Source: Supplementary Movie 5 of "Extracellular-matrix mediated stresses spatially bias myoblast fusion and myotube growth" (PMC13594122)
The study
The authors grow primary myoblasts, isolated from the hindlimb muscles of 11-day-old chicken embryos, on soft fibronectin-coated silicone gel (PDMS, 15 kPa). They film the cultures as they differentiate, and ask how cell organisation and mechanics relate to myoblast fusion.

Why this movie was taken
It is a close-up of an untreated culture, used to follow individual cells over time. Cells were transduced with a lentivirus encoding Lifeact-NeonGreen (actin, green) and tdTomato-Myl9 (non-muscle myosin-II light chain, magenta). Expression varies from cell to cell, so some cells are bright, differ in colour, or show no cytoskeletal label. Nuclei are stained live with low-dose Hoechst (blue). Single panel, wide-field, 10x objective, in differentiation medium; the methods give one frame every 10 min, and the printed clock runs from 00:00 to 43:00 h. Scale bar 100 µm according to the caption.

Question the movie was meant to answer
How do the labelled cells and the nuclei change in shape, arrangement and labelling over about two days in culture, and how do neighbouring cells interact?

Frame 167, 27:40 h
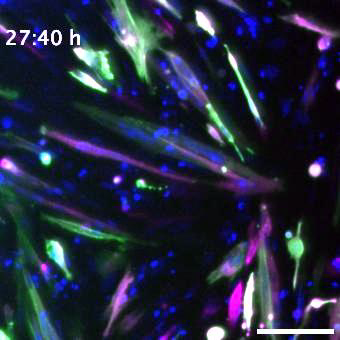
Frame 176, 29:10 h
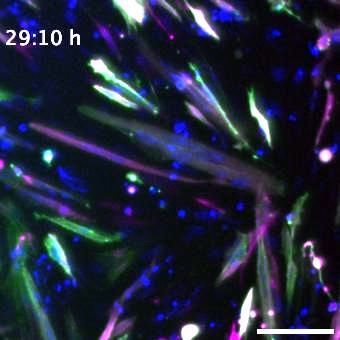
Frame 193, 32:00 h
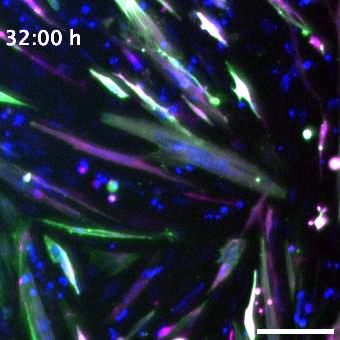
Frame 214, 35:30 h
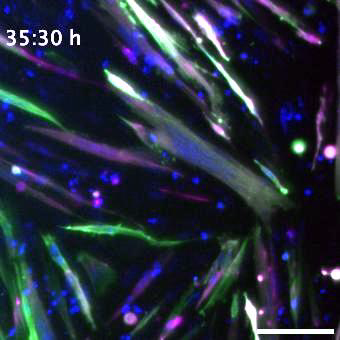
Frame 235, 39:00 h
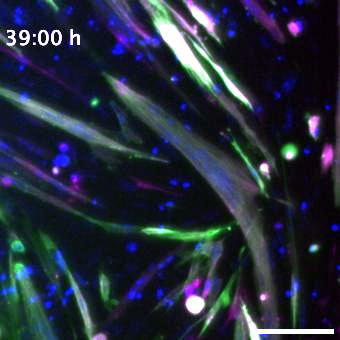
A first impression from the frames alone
Contact lasts one to three hours, then label is handed over within 10–20 min. Seen: the first Lifeact-bright cell touches the band at about 30:40, keeps a sharp boundary to 31:50, and has dimmed by 32:00 as Lifeact rises in the band. The second docks by about 33:10, is still sharp at 35:30 and has no separate profile at 36:50; the earlier notes place its loss at 36:00–36:10. No bright cell re-emerges, unlike the early candidates. Inference: a slow licensing step, such as gain of fusogen competence or build-up of an actin focus, may limit fusion, followed by fast pore opening. Two events in one field, with no membrane marker, do not give a waiting-time distribution.

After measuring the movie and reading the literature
Two muscle cells touch, then merge within an hour
In one field, two of two bright chick muscle precursor cells lay against a growing muscle fibre for about one and three hours and then lost their label to it within 20–30 minutes, but two neighbours that touched longer left unfused, and the source paper already shows this kind of fusion.

The inference of a slow licensing step could not be tested properly: there is no membrane marker, no fusogen reporter and one frame per 10 min. The one test the movie allows came out against it. Two of two labelled cells that I followed, chosen by eye, lay against the same fibre for about 6 h and 5 h and then withdrew. Long contact is therefore not a sign that a cell will fuse.

The two events themselves are real. When a myoblast joins a fibre their contents mix, so a bright cell empties into a dim one. The first cell reaches the fibre at about 30:40 and stays sharp until 31:50. Its actin label then falls from 252 to 109 in three frames as the fibre front rises from 58 to 103; a neighbouring fibre does not brighten. The fibre gains at least what the cell loses in both colours. The second cell abuts the rear of the first, already absorbed, cell from about 33:00, shows an actin spot at its front at 35:50–36:00, and loses its bright profile by 36:10. Contact lasted about 1.2 and 3 h, donor loss 20–30 min.

Several measurements blunt the picture. Both donors are saturated. The fibre and a control were already creeping up before event 1; filling is only broadly ordered by distance. In event 2 the nearby fibre only regains its earlier level, and its middle takes about an hour to rise. A third fusion, in Movie 6, has a contact under an hour by eye; its donor dims quickly but the receiver fills over more than 80 min. So the stated timing holds for two of three fusions examined, and event 2 in Movie 6 is a replay, not a repeat.

Chance waiting explains the data better than a set delay (about 60% against 20%); wide-field overlap remains possible.

Most of this is in the paper. Event 2 is in Supplementary Fig 3a and Movie 6; focus life is about 17 min; contacts last about 2–7 h. Main Fig 2b could not be viewed and Supplementary Fig 7 was read only by legend. Fly and mouse studies show the same short actin stage and, in mouse, coupled membrane loss and mixing. What is left is dwell by outcome, from too few cells to conclude.

A myosin-rich streak lingers in both donors, but its later rise does not fit simple retention and it is a weak lead.

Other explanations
1. Chance waiting (about 60%): a low probability of fusion per hour of contact. For: fusing dwells (about 0.5–3 h, 3 events) fall below the two separating ones (5–6 h) and overlap the low end of the paper's 2–7 h. Against: too few events to test a distribution.
2. Licensing or maturation (about 20%). For: an actin spot just before event 2; published focus life about 17 min. Against: 2 of 2 long contacts failed; the short focus cannot itself fill hours; no reporter.
3. Apparent dwell is projection or migration along the edge (about 20%). For: the event 1 tip is still sliding; wide-field, no membrane marker. It equally weakens the two separating cases.
4. Passing under, death or bleaching (under 5%). Against: gain matches or exceeds loss in both colours in event 1. Event 2 mass balance was not measured.
5. Saturation hides a slow early loss. For: both donors are clipped and Movie 6 shows band G rising before the drop (55, 63, 74, 95 at frames 7, 8, 9, 14). Shifts onset by one to two frames.

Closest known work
Nearest, opened: PMC13594122 (the source). Same: event 2, actin foci of about 17 min, contacts of hours. Left as new: only the pairing of dwell with donor-loss time in two events, and two longer contacts that separated.
PMC4256407 (opened): Drosophila; focus to overt fusion averages about 12 min, some over 30. Same short actin stage; no hours-long contact in the passages read.
PMC8693863 (opened): mouse myoblast to myotube at a single protrusion, membrane marker lost as cytoplasm mixes; pathway conserved in chicken. It has the membrane marker missing here; no dwell distribution in the passages read.
PMC12854672 (opened): mouse Arp2/LifeAct protrusions that dissolve right after fusion.
Leads only, not opened: PMC10912675, PMC7854756.

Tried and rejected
Splicing, gain change and bleaching rejected for event 1. Movie 6 freeze frames were not counted as time. Segmentation of the thin separating cell failed after f238, so its exit rests on the eye. The actin focus as the filler of hours is rejected by its published life of about 17 min. A magenta cell that seems to join the band around f152–175 was not measured or counted. Searches returned no vertebrate contact-to-fusion dwell distribution among titles and openings; not proof of absence.

